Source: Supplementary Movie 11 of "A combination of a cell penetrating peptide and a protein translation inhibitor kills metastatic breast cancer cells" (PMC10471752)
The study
The authors grow human breast cell lines (non-cancer control MCF-10A and the cancer lines MDA-MB-231 and MDA-MB-157) in 96-well plates and film them with a cell-penetrating peptide (NAF-1 44-67, 15 µM), with the protein synthesis inhibitor cycloheximide (CHX, 100 µM), with both, or with neither. They measure cell death, cell movement, vesicles and cellular protrusions.

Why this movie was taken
It is the CHX-only condition for MDA-MB-231, a metastatic triple-negative line; no peptide is present. Single panel, live imaging on an automated microscope (BioTek Lionheart FX) at 37 °C and 5% CO2. The grey image is transmitted light (the paper describes phase contrast). Propidium iodide (PI) is in the medium; it enters cells whose plasma membrane has lost integrity and is used as the marker of cell death. The display colour of PI is not stated. The printed clock (h:min:s) runs from 0:00:00 to 19:58:42; the frame interval for this movie is not stated. Scale bar 100 µm.

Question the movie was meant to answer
Over about 20 h in CHX alone, what happens to the shape, movement, protrusions and PI labelling of MDA-MB-231 cells, if anything?

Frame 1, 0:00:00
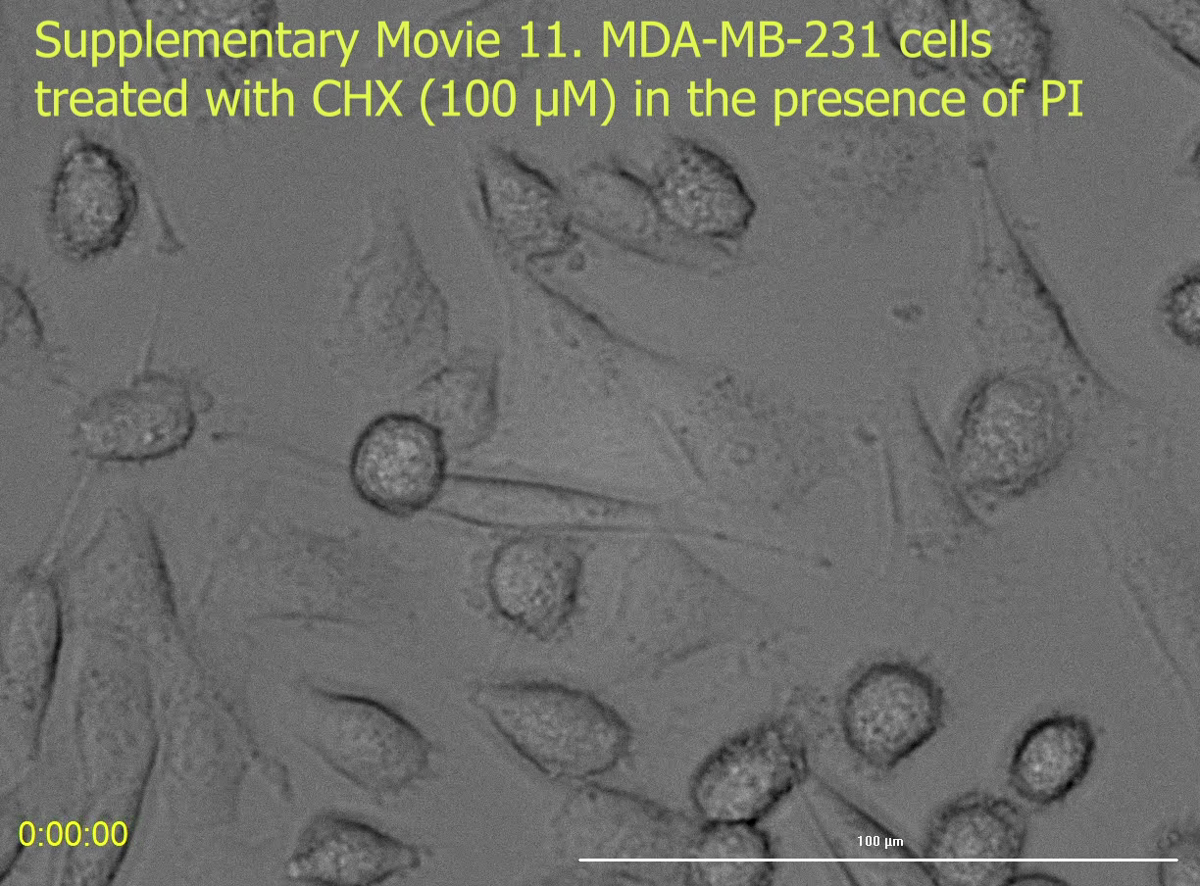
These MDA-MB-231 cells are mesenchymal-like breast cancer cells that crawl individually: actin polymerisation pushes out lamellae and filopodia, integrin adhesions grip the substrate, and myosin pulls the rear forward, often leaving thin retraction fibres. Most of this machinery is long-lived protein, recycled rather than made anew for each step. Cycloheximide blocks translation elongation on cytosolic ribosomes, so short-lived proteins should decline within hours, among them cyclins and survival factors such as MCL-1 and c-FLIP. The experiment therefore asks how long existing protein stocks can sustain shape, movement and membrane integrity without replacement. PI is kept out by an intact plasma membrane and brightens on binding nucleic acid once that barrier fails.

At the start, the population is sparse and mixed in shape. Some cells are so thinly spread that they barely contrast with the background, one with a nucleus and nucleolus faintly visible; others are spindles with long, fine processes, and many are compact with granular cytoplasm and ruffled or spiky edges. The smooth, round cell near the centre may be in mitosis or only loosely attached; one frame cannot decide. No PI-labelled nucleus is evident, so the rounded cells appear to have intact membranes and rounding alone does not indicate death.

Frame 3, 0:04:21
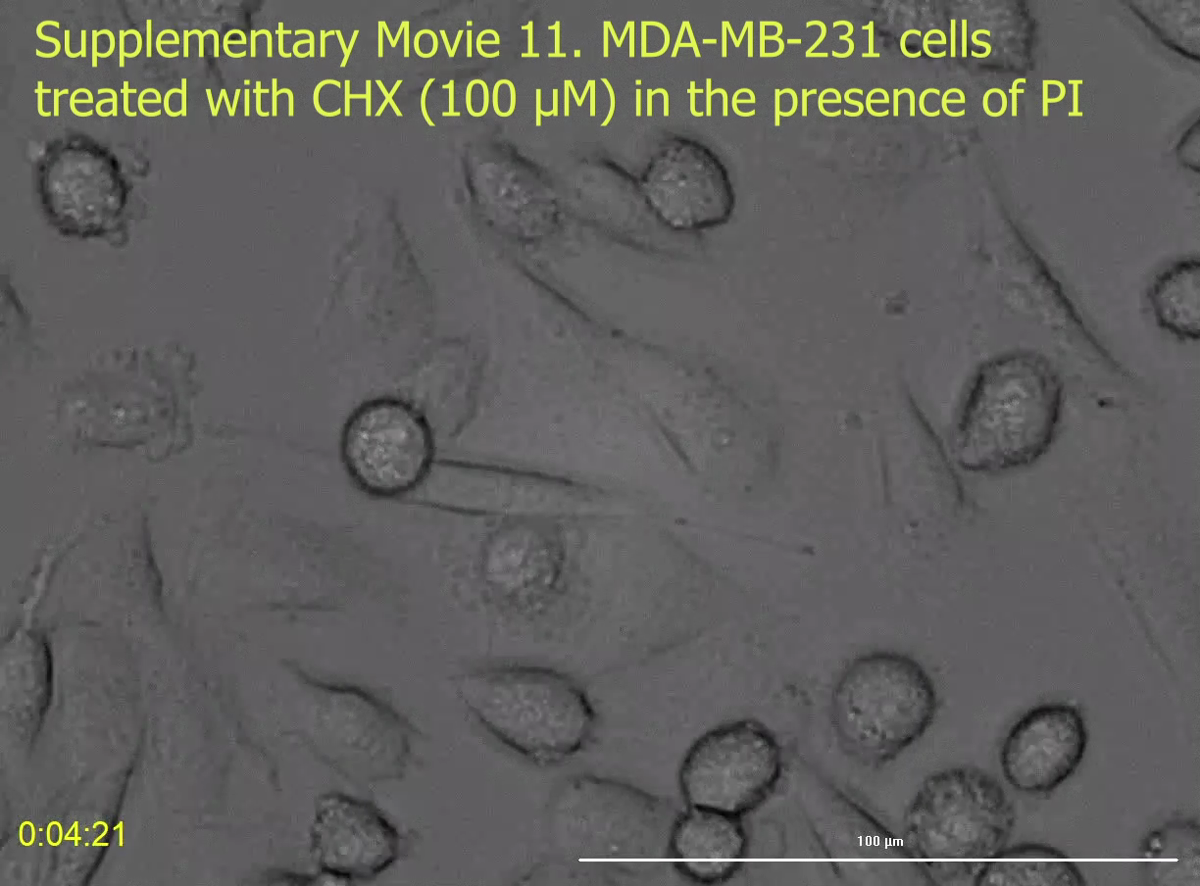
Neighbouring cells are remodelling their edges in opposite directions within about four minutes, so the actin and myosin machinery is still working. One compact cell near the left edge has flattened into a thin, lobed sheet, and the cell just below the smooth round one has spread a thin, ruffled skirt around its central body. This fits actin-driven lamella extension with new adhesion.

Meanwhile, the large cell to the right has lost the thin margin along one side, and a cell near the bottom has drawn in its spiky edge and rounded up, probably as cortical myosin tension outweighed adhesion. The upper-left cell has gained small knobs that could be blebs or ruffles. Part of the sharper outlines may come from a slight focus change.

This is probably too fast to reflect protein depletion by CHX and looks like baseline protrusion and retraction. The smooth round cell is unchanged, still without signs of division, and no PI-positive nucleus is evident.

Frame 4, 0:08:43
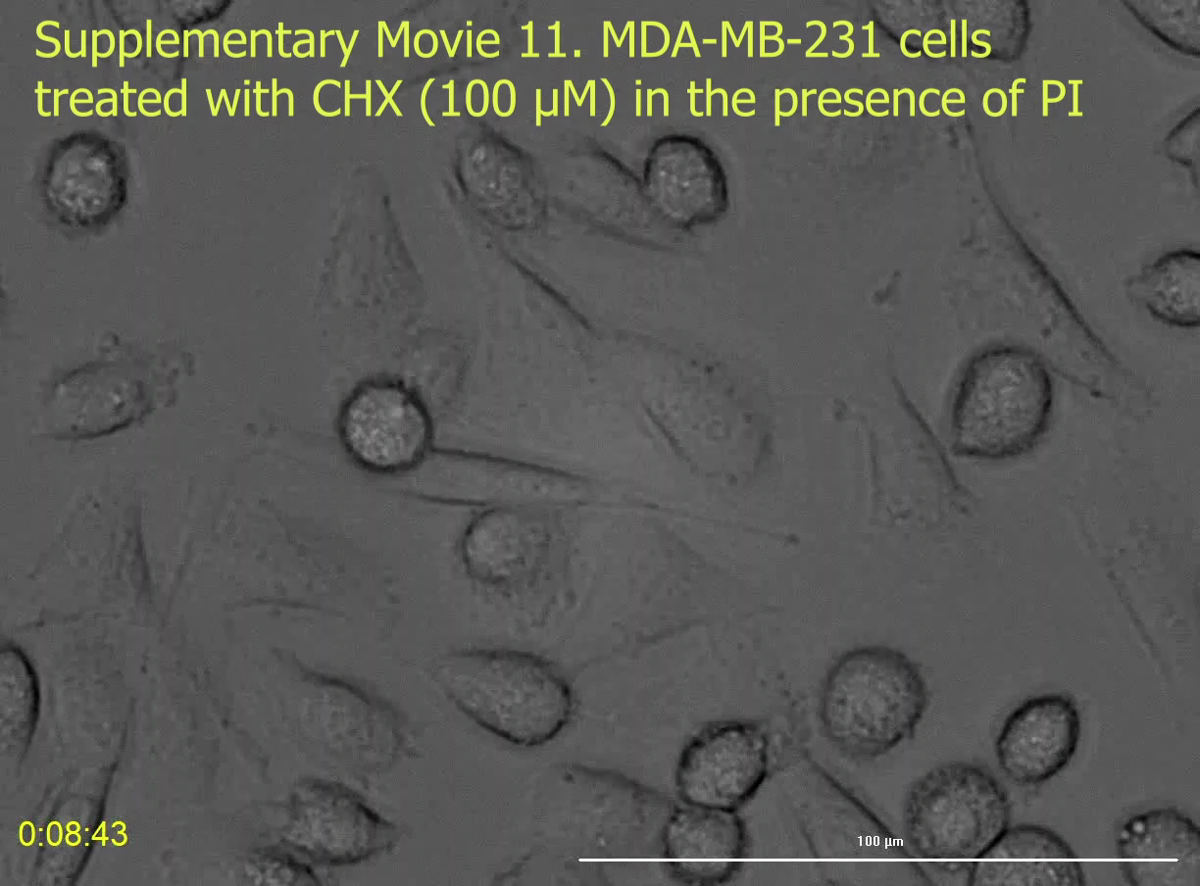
The cells keep reshaping their edges, and some margins that looked uniform are becoming one-sided. The cell just below the smooth round one now has its body against one side of its thin skirt, with the ruffled sheet mostly on the other. The flattened cell near the left edge has similarly gathered into a compact oval, leaving knobby membrane on one flank. Local actin assembly on one side and myosin-driven retraction on the other could produce this asymmetry, though it need not lead to directed crawling; the small shift of the whole field is not migration.

The upper-left cell has lost its knobs and regained a nearly smooth outline. That reversibility fits blebs or ruffles being drawn back, and argues against the start of apoptotic blebbing. Near the bottom left, a compact cell has spread into a tapered shape, and a cell at the right edge has extended a short point.

The smooth round cell has not divided or spread, and no PI-positive nucleus is evident, so there is still no sign of a CHX effect.

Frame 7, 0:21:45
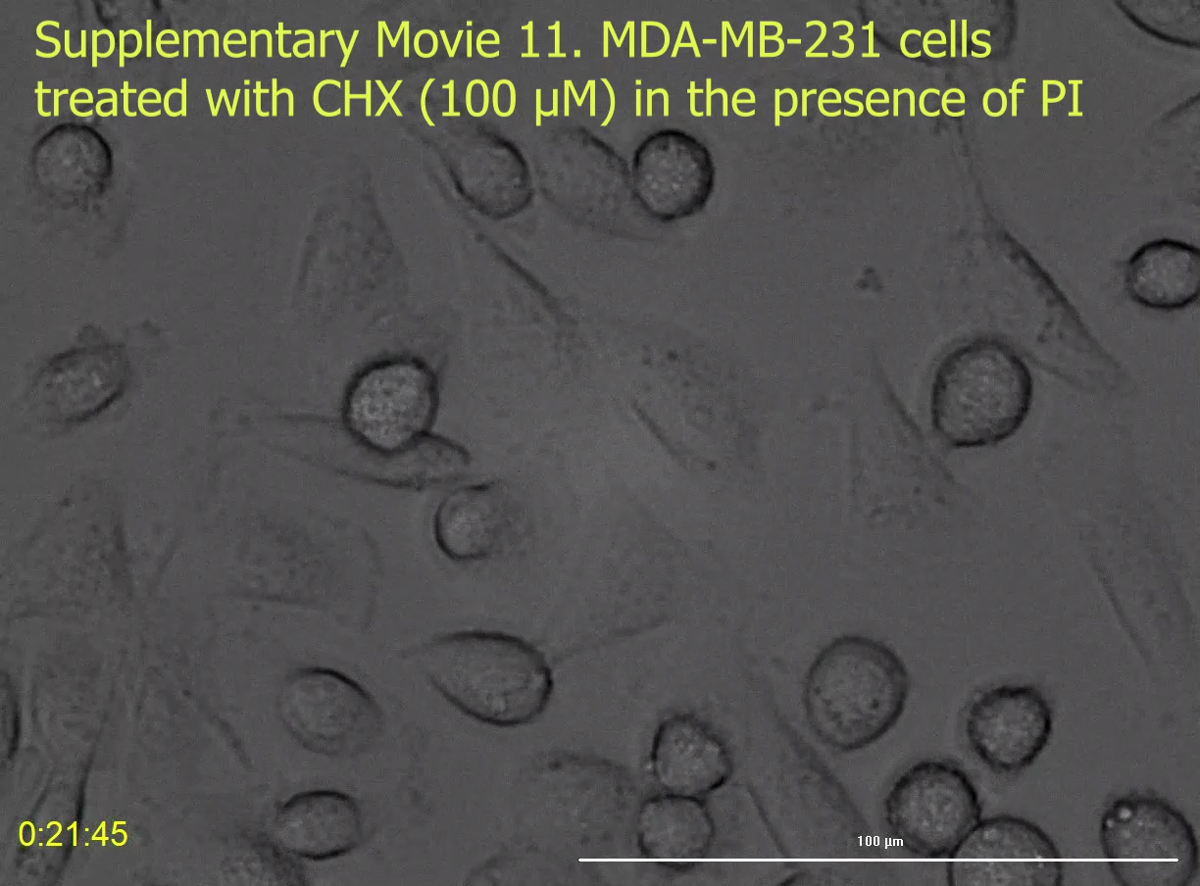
The spindle cell just below the smooth round one has released its long process. Within about four minutes the process shortened by roughly 40 µm, then drew in more slowly until the end was a blunt lobe, while the cell body shifted toward its opposite, still extended end. Fast-then-slow shortening fits loss of the tip adhesion and elastic recoil, followed by actomyosin contraction. This is probably rear release during a crawling step, so adhesion turnover and contractility still work.

Two tapered cells at the lower left have gathered into smooth ovals, while the upper-left round cell has put out a faint skirt, so retraction is not uniform. A cell near the bottom briefly grew knobs that largely disappeared, more like reversible blebbing than progressive death.

The smooth round cell is now less circular and has shifted slightly against the retracting spindle. It has not divided, and this weakens, without excluding, the mitotic reading. No PI-positive nucleus is evident, and nothing here points specifically to CHX.

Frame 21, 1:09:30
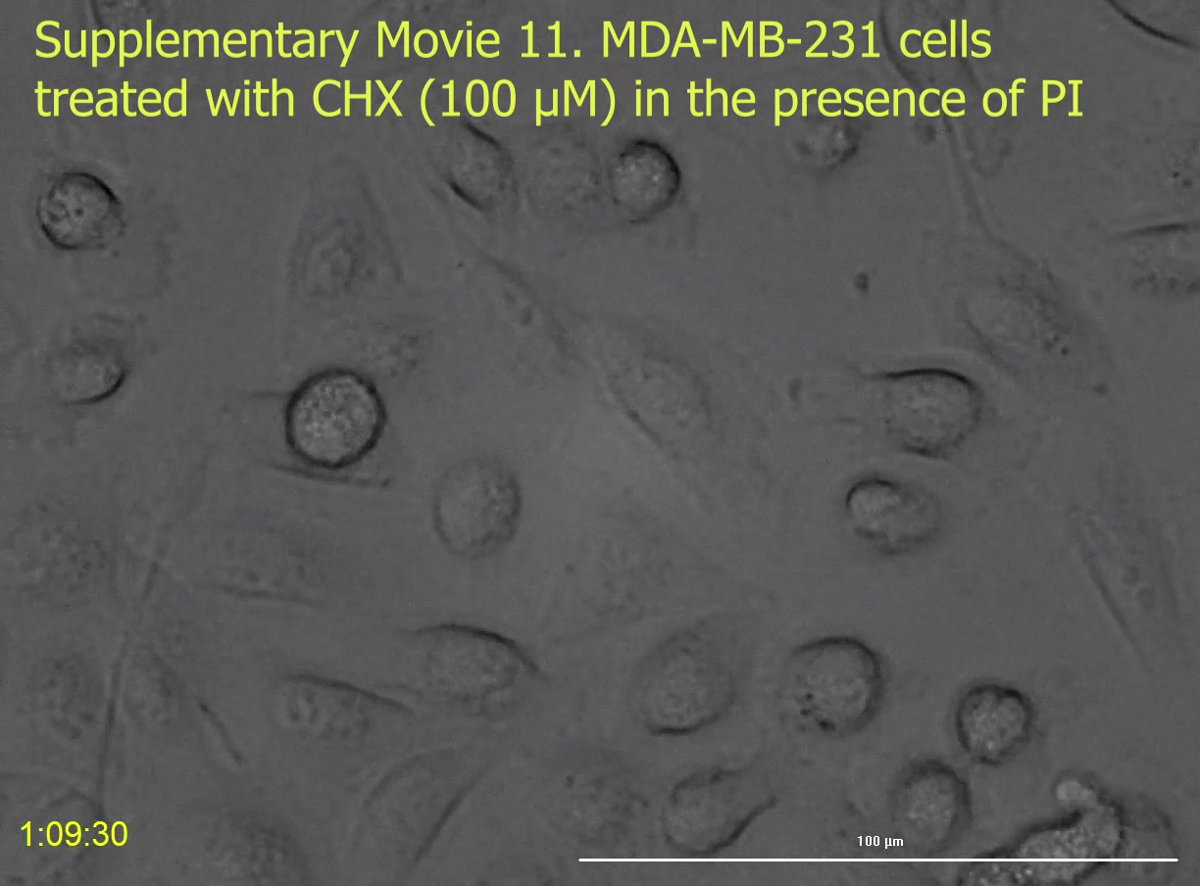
Several compact cells are spreading, so adhesion and actin-driven edge extension still work more than an hour into filming. The cell below the smooth round one widens from about 10 to 15 µm and loses its dark rim, mostly before 0:52, as its body thins. The upper cell of the bottom pair and the ovals at lower left also flatten or elongate. Enlarged outlines argue against focus change alone. In HT-29 colon carcinoma cells, one hour in 50 µM CHX cut adhesion to matrix to about 30–56% of untreated [PMC2374274], so new protein can matter for attachment, but spreading here is not visibly blocked. Recovery from plating or handling could explain it.

Contraction continues too: between 0:52 and 1:05 a compact cell appears where a thinly spread one lay, beside the large right-hand cell, which is itself flattening. Probably the thin cell drew in. At the bottom right, a cell becomes irregular with a bulging, bleb-like edge, perhaps early injury or vigorous blebbing.

The smooth round cell remains undivided, making normal mitosis less likely. No PI-positive nucleus is evident.

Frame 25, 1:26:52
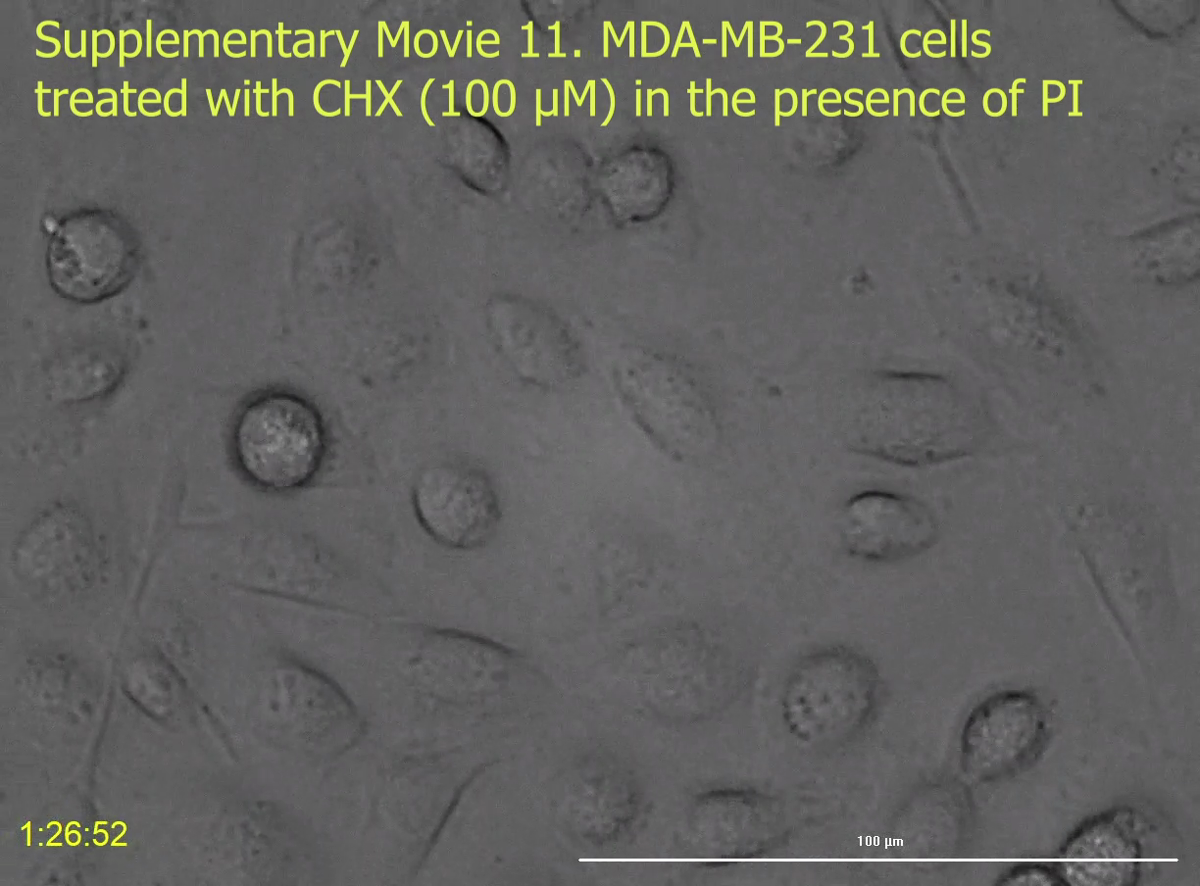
These cells are still contracting, spreading and moving nearly 90 minutes in, so existing cytoskeleton and adhesions remain usable despite CHX. The smooth round cell shifts steadily by about 10 µm away from its right-hand neighbours without spreading or dividing. It is probably loosely attached and pulled by fine tethers or propelled by its cortex, since neighbours do not share the shift. Beyond it, a thin spindle draws in to a distinct oval, mostly after 1:18, while the large right-hand cell and one near the bottom centre flatten further.

The upper-left cell develops more obvious dark vesicles, which end up gathered on one side, and keeps a small knob at its edge. These could be macropinosomes or swollen endolysosomes, but the image cannot identify them or link them to CHX.

At lower right, one cell tapers toward a flattening neighbour. The bulging cell at the bottom right has lost its large protrusion and become compact, which weakens the injury reading. No PI-positive nucleus is evident.

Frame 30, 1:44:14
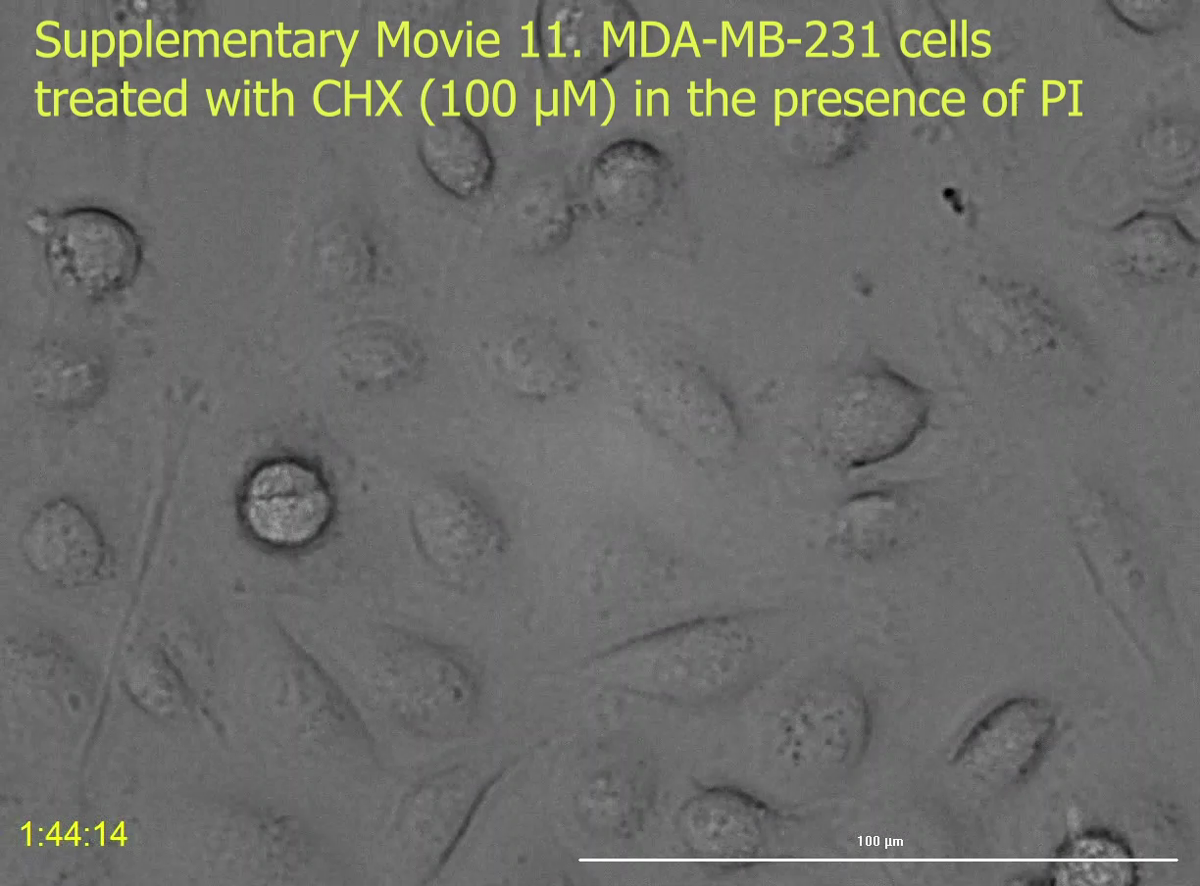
The round cell keeps moving, about another 10 µm, mostly after 1:35, while staying smooth and nearly circular. A dark line crosses first its leading edge and later its middle, resembling a cleavage plane or metaphase plate. The line stays almost fixed relative to the substrate while the cell advances across it, whereas a division plane should travel with the cell. It is therefore more likely a retraction fibre or neighbour's process that the cell is crossing, or a constriction it is squeezing past; division is not excluded.

Attached cells still polarise and spread. A broad cell near the bottom centre has drawn out two long, tapered ends since about 1:31, and the compact cell right of the round one has flattened. The large right-hand cell instead gathers into an asymmetric, pointed body, as contraction would produce.

No PI-positive nucleus is evident, so existing proteins still support membrane integrity and shape change under CHX.

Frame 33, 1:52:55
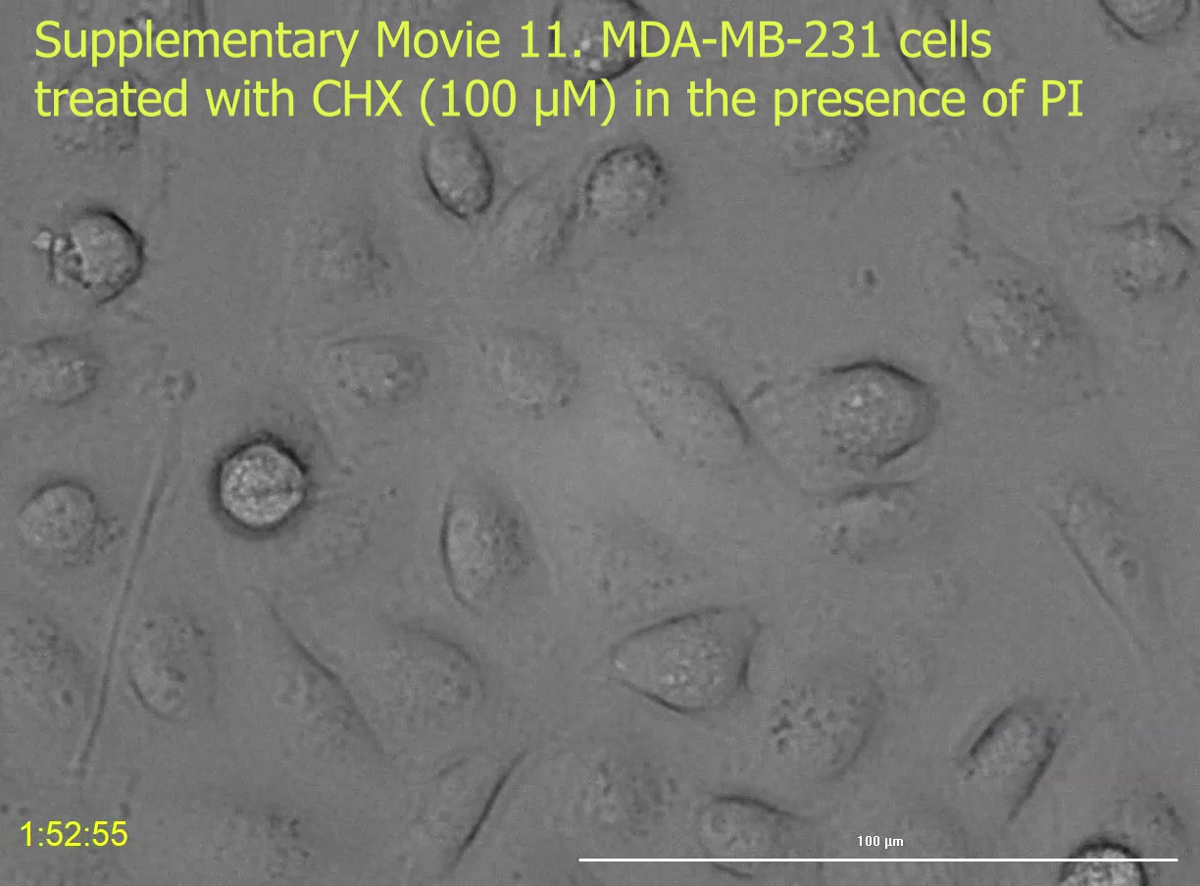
Adhesion and contraction still switch quickly in individual cells. The broad cell near the bottom centre keeps both tapered ends until at least 1:48, then by 1:52 pulls them in by roughly 5–10 µm, leaving a teardrop body with a blunt end. This fits loss of tip adhesions followed by actomyosin contraction, so its polarity was short-lived. The large right-hand cell first gathers into a compact oval, then extends a thin sheet from its left flank, while the flat cell at upper right sends out a long, narrow process by 1:48.

The round cell changes direction, moving about 5 µm sideways and partly back by 1:48, then pauses. The dark line stays where it was, so it now lies in the opposite half of the cell, which further weakens the cleavage reading. Faint material beside the cell may be retraction fibres.

At upper left, bubble-like structures become prominent along one flank; they could be blebs or swollen vesicles, with no clear link to CHX. No PI-positive nucleus is evident.

